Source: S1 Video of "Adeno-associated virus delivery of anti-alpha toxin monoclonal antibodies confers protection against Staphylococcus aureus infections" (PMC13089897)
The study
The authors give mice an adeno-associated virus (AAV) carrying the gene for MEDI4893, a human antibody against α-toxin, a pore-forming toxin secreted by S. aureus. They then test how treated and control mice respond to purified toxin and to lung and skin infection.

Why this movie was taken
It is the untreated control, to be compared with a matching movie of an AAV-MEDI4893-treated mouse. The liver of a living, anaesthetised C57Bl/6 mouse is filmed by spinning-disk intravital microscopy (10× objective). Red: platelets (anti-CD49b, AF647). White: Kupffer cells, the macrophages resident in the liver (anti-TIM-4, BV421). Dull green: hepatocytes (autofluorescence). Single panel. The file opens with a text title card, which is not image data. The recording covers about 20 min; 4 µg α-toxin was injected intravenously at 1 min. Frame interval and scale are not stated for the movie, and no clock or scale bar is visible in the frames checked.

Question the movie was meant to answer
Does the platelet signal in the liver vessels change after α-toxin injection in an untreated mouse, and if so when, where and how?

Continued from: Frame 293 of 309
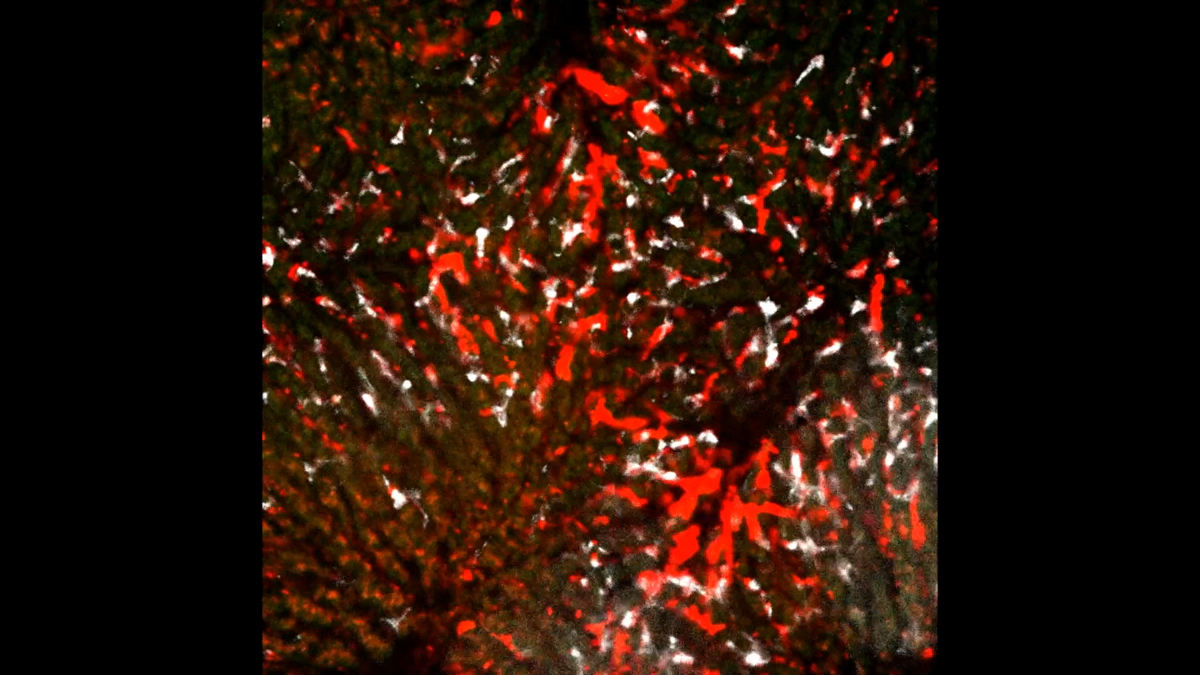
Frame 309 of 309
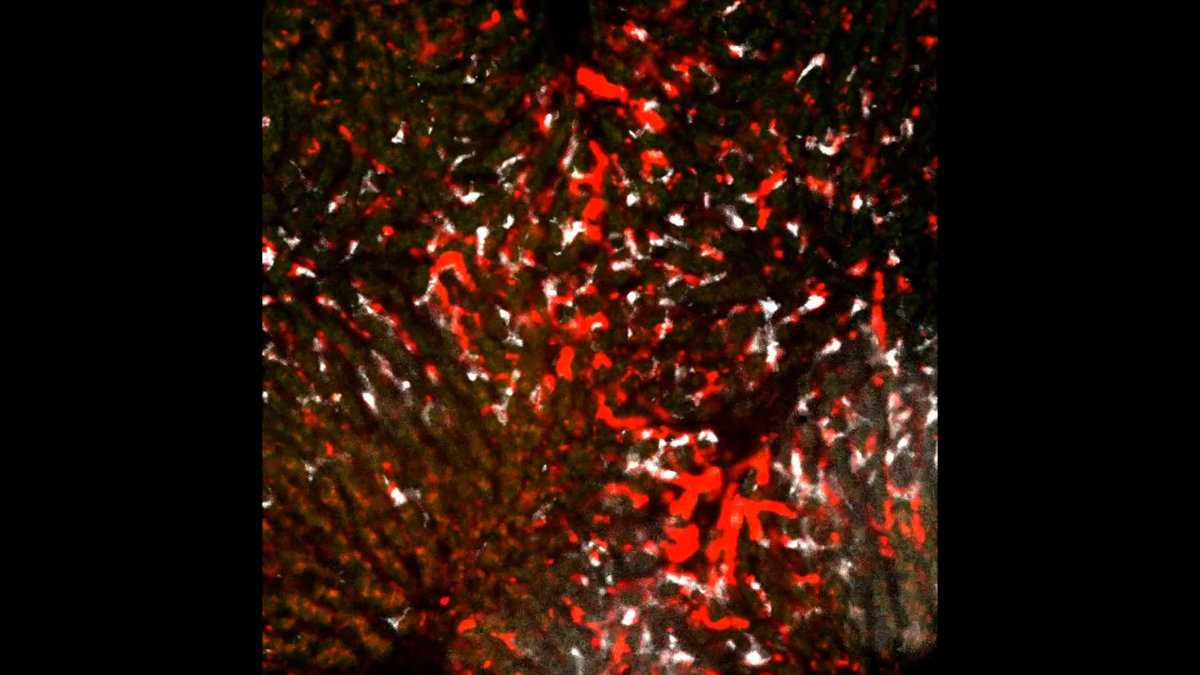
The platelet response has settled into partial, lasting obstruction: CD49b cover stays near 5.5% of the field, about ten times its pre-aggregation minimum. Aggregates still rework themselves at about the same pace as before. In the second vessel, the gap through the core stays open, while CD49b masses on either side hold their branches. One lobe detaches and rejoins around frames 299–300, and the two halves touch briefly at frame 306, so bonds probably re-form as well as break. In the first vein, the middle strand alternately breaks and rejoins and is in pieces at frame 309. The upper mass and the piece beside its Kupffer cell scarcely move.

Some blood still moves: a clump enlarges and elongates beside a macrophage in the Kupffer-poor zone from frame 304 to 307 and has mostly gone by 309, while smaller clumps pass near the presumed central vein. That zone is therefore reached by small aggregates, though few lodge. Kupffer cells stay anchored.

Overall, this untreated liver shows delayed aggregation after toxin, first in wide vessels, then in their branches, without full clearance. CD49b alone cannot show whether platelet activation, endothelial injury or both cause it. The antibody-treated mouse, given the same toxin dose, forms no such masses, which supports dependence on toxin.

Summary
The liver filters slow blood through sinusoids lined with anchored Kupffer cells. No clock is visible, so times assume even sampling over 20 minutes from the first tissue frame, 121; toxin then enters near frame 130. Until about frame 175 (5.7 min), CD49b material turned over beside Kupffer cells and streamed through open vessels, and its total declined, as it also did in the antibody-treated mouse. From frame 186 (about 7 min, some 6 min after toxin), a clump held and grew in one wide vessel, with a second vessel following by frames 200–214 (8.5–10 min). Clumps fused into large masses by frame 228 (11.5 min). From frame 233 (12 min), they stretched, split and moved into branches, and many lodged there. CD49b cover rose about tenfold, from 0.5% of the field to a plateau near 5.5% from frame 261 (15 min). The second vessel's mass kept growing until it split between frames 292 and 293 (18 min), yet obstruction remained at the end. Known toxin biology suggests pore-driven calcium entry, platelet activation and αIIbβ3 bridging, but none of these was labelled. Continued movement of fragments shows that some flow persisted.

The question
Yes, the platelet signal changes. CD49b-positive aggregates appear about 6 minutes after the expected injection, first in wide, probably portal vessels, then in their branches and nearby sinusoids. They grow, fuse, fragment and re-lodge, and do not clear. Frame 121 is the baseline; frames 136 and 175 show no build-up; 186–228 show onset and growth; 233–261 show fragmentation with continued growth; 261–309 show a plateau of partial obstruction. The movie answers where and how clearly, but when only approximately, because injection is unmarked. The antibody-treated mouse, given the same toxin dose, ends with less CD49b cover than it began with (0.7% to 0.2%) and forms no large mass. In the authors' labelled-toxin movie of another untreated mouse, toxin floods the sinusoids and aggregates follow. Both support toxin as the cause, but these are single representative animals without a toxin-free vehicle control, and CD49b cannot separate platelet activation from endothelial injury.

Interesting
1. Large aggregates spare the Kupffer-poor zone of converging sinusoids, where CD49b cover stays near 1% while it rises several-fold elsewhere. Upstream vessels may trap them, or portal endothelium or Kupffer cells may promote adhesion; in other work, α-toxin was reported to start platelet clustering on Kupffer cells [PMC7527534]. The pattern is clear; the cause is uncertain. Label portal and central endothelium, and repeat after Kupffer-cell depletion.

2. Aggregates split, rejoin and change shape over minutes, suggesting weak bonds between platelets and to the wall, with little stabilising fibrin. In other work, the toxin makes ADAM10 cleave platelet GPVI, which lowers adhesion to endothelium [PMC10688991]; this could help them slide. I am confident of the behaviour, not the composition. Image fibrin and P-selectin with a flow tracer, and block αIIbβ3 or P2Y12.

3. TIM-4-positive Kupffer cells stay in place but dim by about two thirds. About half is lost in the treated mouse too, so most of this is probably bleaching. The excess here, with fading of fine processes, comes with a halving of hepatocyte autofluorescence that the treated mouse does not show. A shared cause such as focus, tissue tilt or congested blood absorbing light is simplest; cell injury, altered hepatocyte metabolism or TIM-4 shedding remain guesses. Confidence is low. Use a genetic Kupffer-cell reporter with a death dye, vehicle controls and an ADAM10 inhibitor.

